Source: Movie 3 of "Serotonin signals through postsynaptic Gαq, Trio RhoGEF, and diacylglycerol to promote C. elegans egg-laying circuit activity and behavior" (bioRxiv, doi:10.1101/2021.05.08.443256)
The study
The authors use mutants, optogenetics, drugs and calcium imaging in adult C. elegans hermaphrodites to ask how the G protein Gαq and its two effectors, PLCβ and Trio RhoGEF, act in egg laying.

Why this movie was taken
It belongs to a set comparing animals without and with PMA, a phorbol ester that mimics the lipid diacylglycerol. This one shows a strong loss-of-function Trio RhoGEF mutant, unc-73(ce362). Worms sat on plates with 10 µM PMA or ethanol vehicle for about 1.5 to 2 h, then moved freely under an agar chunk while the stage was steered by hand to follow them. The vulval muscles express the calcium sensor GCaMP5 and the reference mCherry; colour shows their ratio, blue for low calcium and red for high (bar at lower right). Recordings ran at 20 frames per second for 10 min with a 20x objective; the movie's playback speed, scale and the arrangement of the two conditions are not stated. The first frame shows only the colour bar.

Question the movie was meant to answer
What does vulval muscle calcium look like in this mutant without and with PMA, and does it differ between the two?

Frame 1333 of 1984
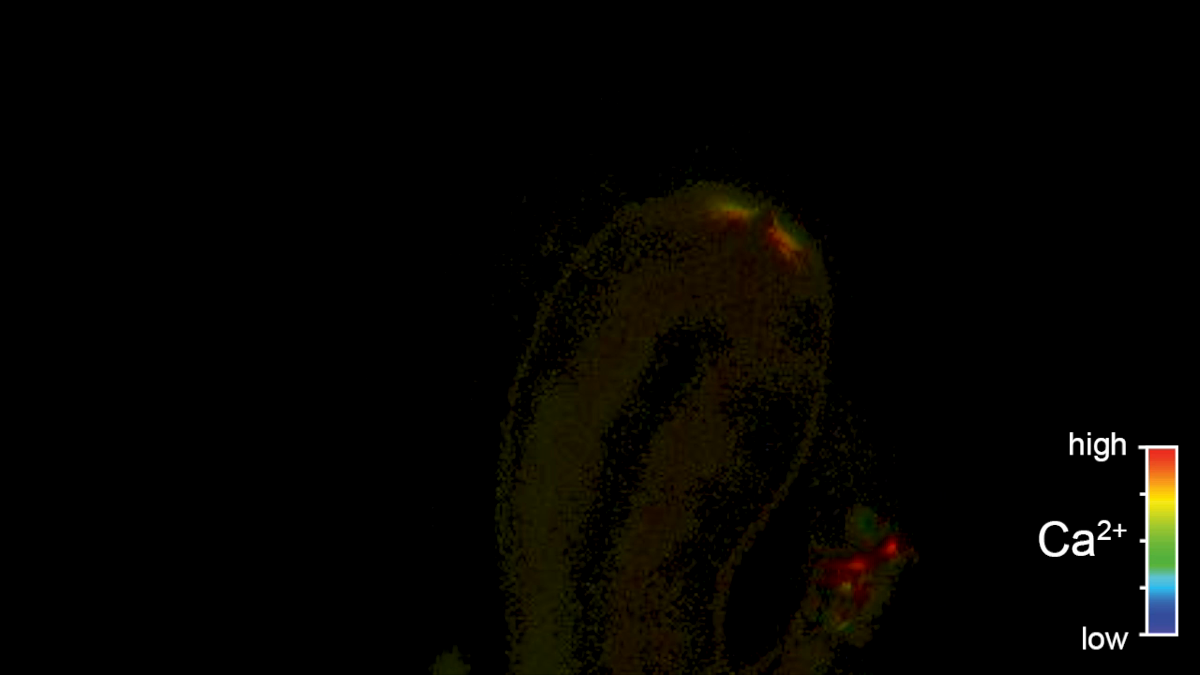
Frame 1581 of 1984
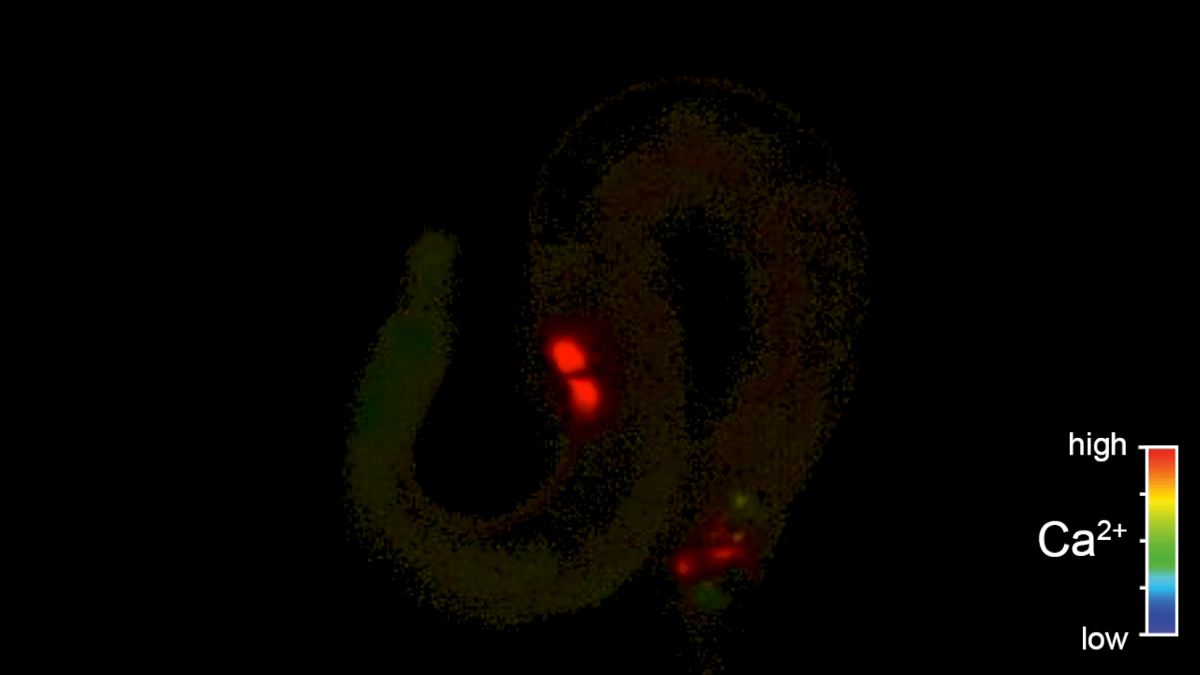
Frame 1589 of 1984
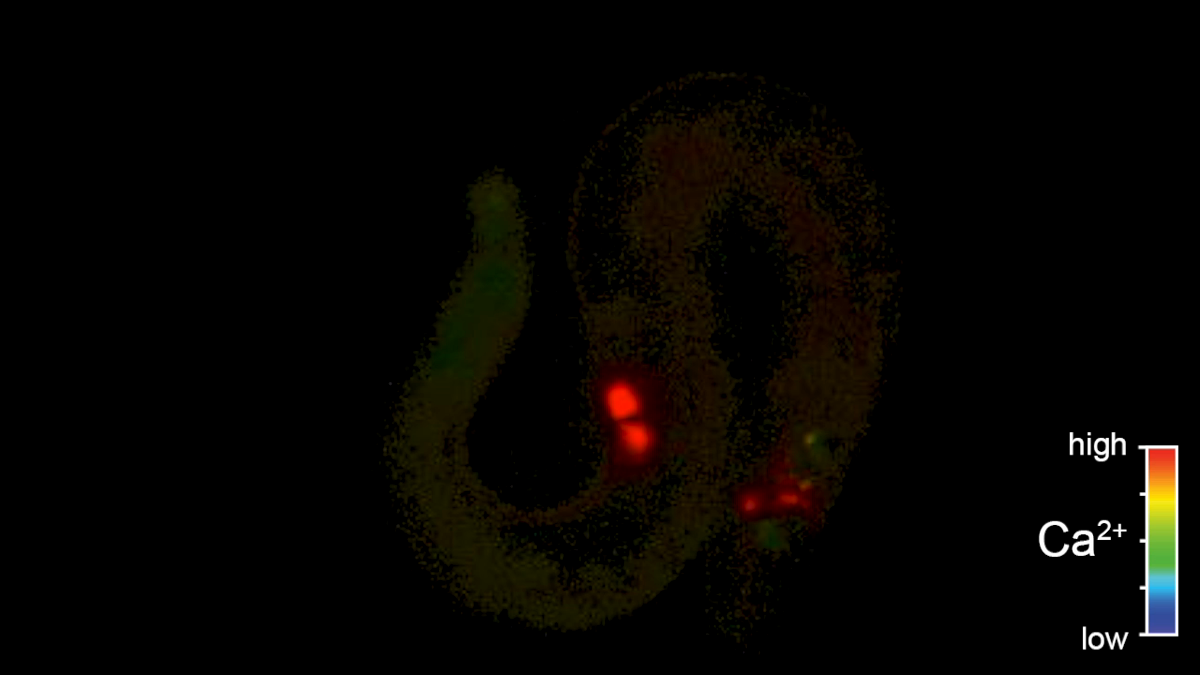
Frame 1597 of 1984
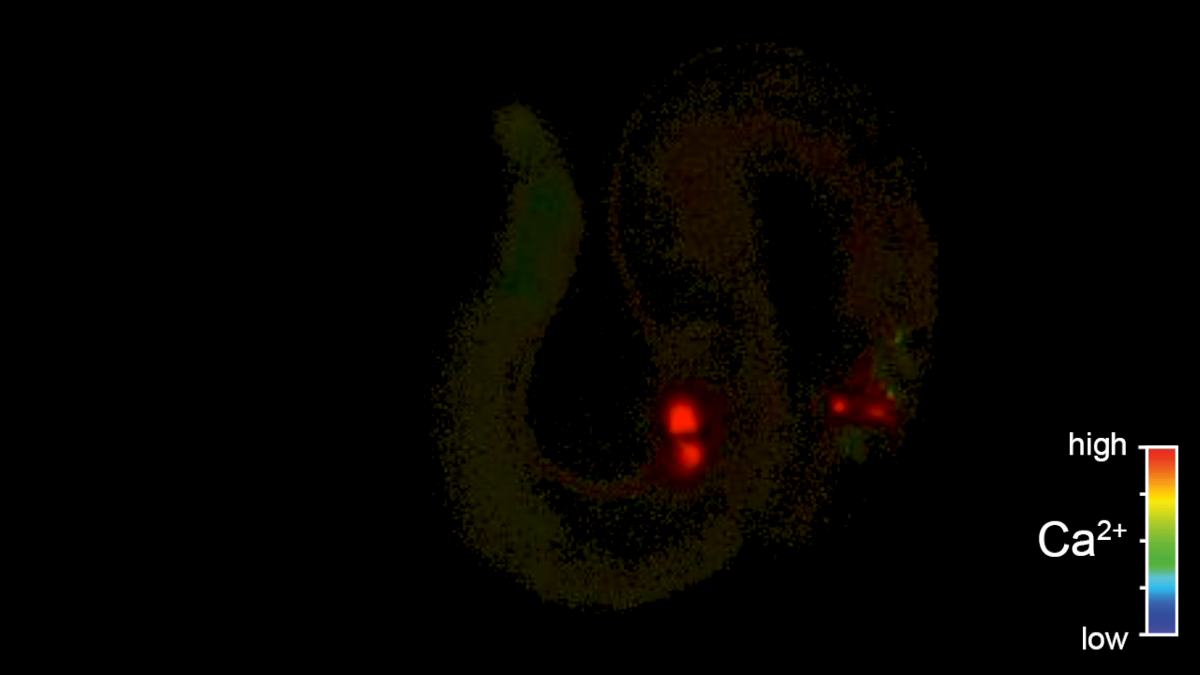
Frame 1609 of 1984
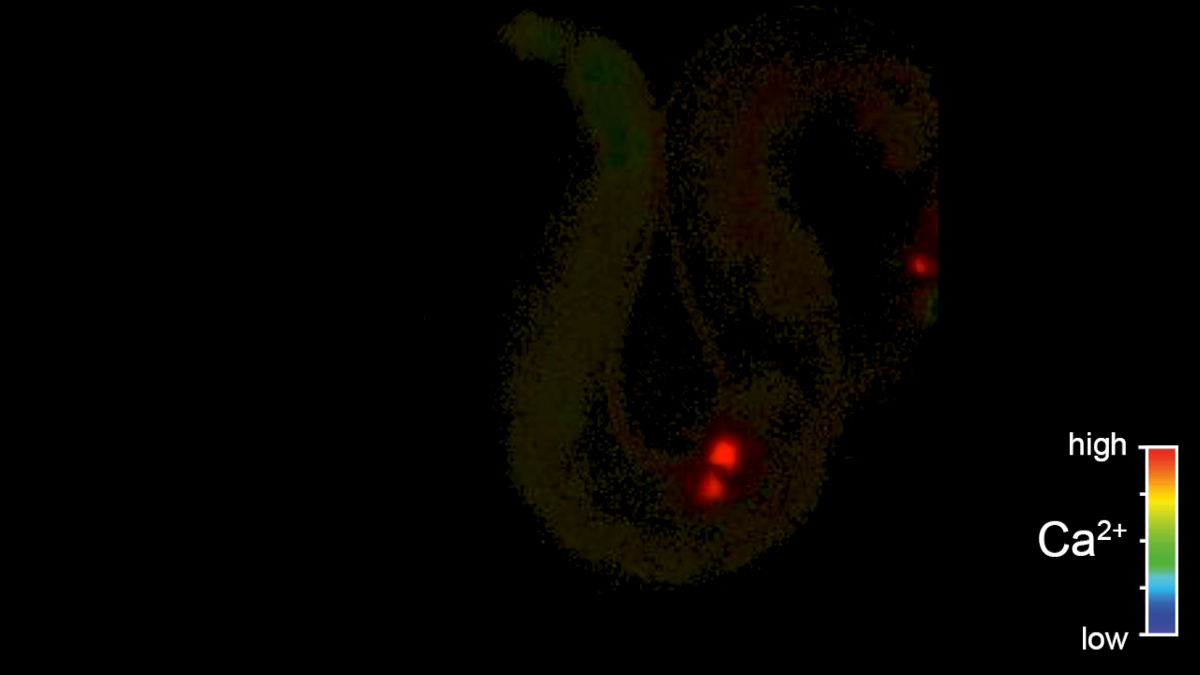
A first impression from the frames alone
One muscle group fires alone and stays near the top of the scale for a long time before its neighbour joins. Seen: at 1415 one group is bright and saturated while the other is raised but dim. At 1471 the first has lost brightness but its ratio is still near the top, and the shared surge comes only around 1513. Known: wild-type twitches are local, and strong transients recruit both groups. Inference: this event is neither a typical twitch, because it persists, nor a coordinated contraction, because it stays one-sided. PMA may prolong calcium entry or slow clearance without ensuring spread, or electrical coupling between the groups may be weak in this mutant. The group that fires first is the one that was lower at rest, so resting level does not predict firing order.

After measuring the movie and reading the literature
Posterior vulval muscles fire alone, then both sides
In one drug-treated mutant worm the rear egg-laying muscles lit up alone for about 116 movie frames before both sides fired together; this is real, but shorter rear-only events also occur in normal worms and one-sided events were described in 2013.

Tests that could not be run come first. The movie has one worm per condition, a clipped ratio display, no stated playback rate, and resolves neither vm1 from vm2 nor any neuron. It cannot show whether PMA lengthens one-sided events, or why one occurs.

What is seen: the posterior vulval muscles of this PMA-treated unc-73(ce362) worm exceed 165 grey levels over frames 1365-1477, 116 frames, with no overlap with the anterior group, whose brightness stays at 118 +/- 7 against 113 +/- 6 at rest. Four thresholds give 100-124 frames. If movie frames are 20 Hz recording frames, which is unproven, this is 5-6 s.

Three measurements correct the first wording. Displayed posterior ratio is pinned at the top until 1621, but its brightness was near rest by 1497-1509, so the event and the shared surge look separate. The anterior ratio creeps up during the bout, so that side is not fully silent. In the surge itself the anterior group half-rises at 1513 and the posterior at 1517, one sampling step apart.

Is it peculiar to this worm? Of 24 bouts lasting 16 frames or more in four active worms, 5 never overlap the other side; each worm has at least one, and two are in untreated wild type (16 and 48 frames). The others last 56 (PMA wild type), 20 (PMA egl-30) and 116 (this one). Most are less clear-cut than this: some pass a strict rule only at certain thresholds, and the egl-30 one fails it. All 5 are posterior, against 0 of 10 anterior bouts, but onset order is mixed, so no posterior-first rule is claimed. Untreated mutants, 2 of 2, show none. Lower resting level in the first-firing group holds in two worms and reverses in two. A crude posture proxy barely changes before, during and after the bout (0.72, 0.73, 0.70), against posture as trigger.

The source paper's Figs 4 and 5 pool the sides, and word searches found no such comparison. The nearest opened paper, Li et al. 2013, already describes wild-type single transients limited to one side, and delayed pairs when vm2 arms are missing. Collins et al. 2016 report asynchronous sides without HSN, and PMC6363226 that the sides are not physically connected. Weak coupling in the mutant is thus unnecessary.

Conclusion, inferred at about 80 percent: a long single transient of a known kind, then a separate double transient. Only its length, in one worm, is left as new.

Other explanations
PMA prolongs calcium entry or slows clearance: not testable with one worm per condition. For: solo bouts are 116, 56 and 20 frames with PMA against 16 and 48 without; egl-30 P stays bright 372 frames in all, 248 of them as a tail after A has dimmed. Against: the 20-frame bout, and ordinary P bouts of 36-148 frames in PMA wild type against 48-68 untreated overlap. About 30 percent as a contributor; does not exclude the main explanation.
Weak coupling caused by the Trio mutation: not needed; wild type fires one-sided too and the sides are not normally connected. About 5 percent.
Posture or stretch: tested with a crude proxy (fraction of a disc round the vulva filled by body). Before, during and after the bout it is 0.72, 0.73, 0.70, and its correlation with P brightness is -0.06 in this worm. Counts against posture as trigger; a permissive role remains. It correlates 0.48 with A and 0.35-0.39 in egl-30, so posture is not irrelevant in general. About 10 percent.
Display clipping: explains the long near-top ratio, not the one-sided brightness rise. About 5 percent as the whole account.
Focus or tilt: A brightness is steady (sd 7.1). About 3 percent.

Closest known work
Nearest: PMC3601818 (opened, passages), Li et al. 2013. Same: single transients limited to anterior or posterior muscles in wild type; delayed double transients in vm2 arm mutants. Differs: no PMA, no Gq or Trio mutant, no single-event durations in the passages read.
PMC5142809 (opened, passages): animals without HSN show asynchronous sides and longer summed peaks. Differs: genotype, no PMA.
PMC6363226 (opened, passages): the two sides are not physically connected; most wild-type transients are vm1 only.
PMC12633729 (opened, passages) and PMC12714348 (opened, no match): nothing on sidedness found.
PMC10219013, PMC6041790, PMC8864752: not in the open collection, not checked.
Left as new: a 116-frame solo posterior event in one PMA-treated Trio mutant.

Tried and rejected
First tracker left the vulva after 1525 in Movie 3 and near 1545-1565 in PMA wild type; replaced and reseeded at 1521; 3 samples lost at the image edge in PMA egl-30. Posterior-first rule: rejected on mixed onset order. Resting-ratio rule: rejected, 2 worms each way. Half-rise times are unreliable where a group barely rises (A at 353 in untreated wild type, A at 1361 in Movie 3). Posture as trigger: not supported by the proxy; true curvature not measured. Egg release at 1505-1629: none visible in fluorescence, so unknown. Real time base: not recoverable from the files.

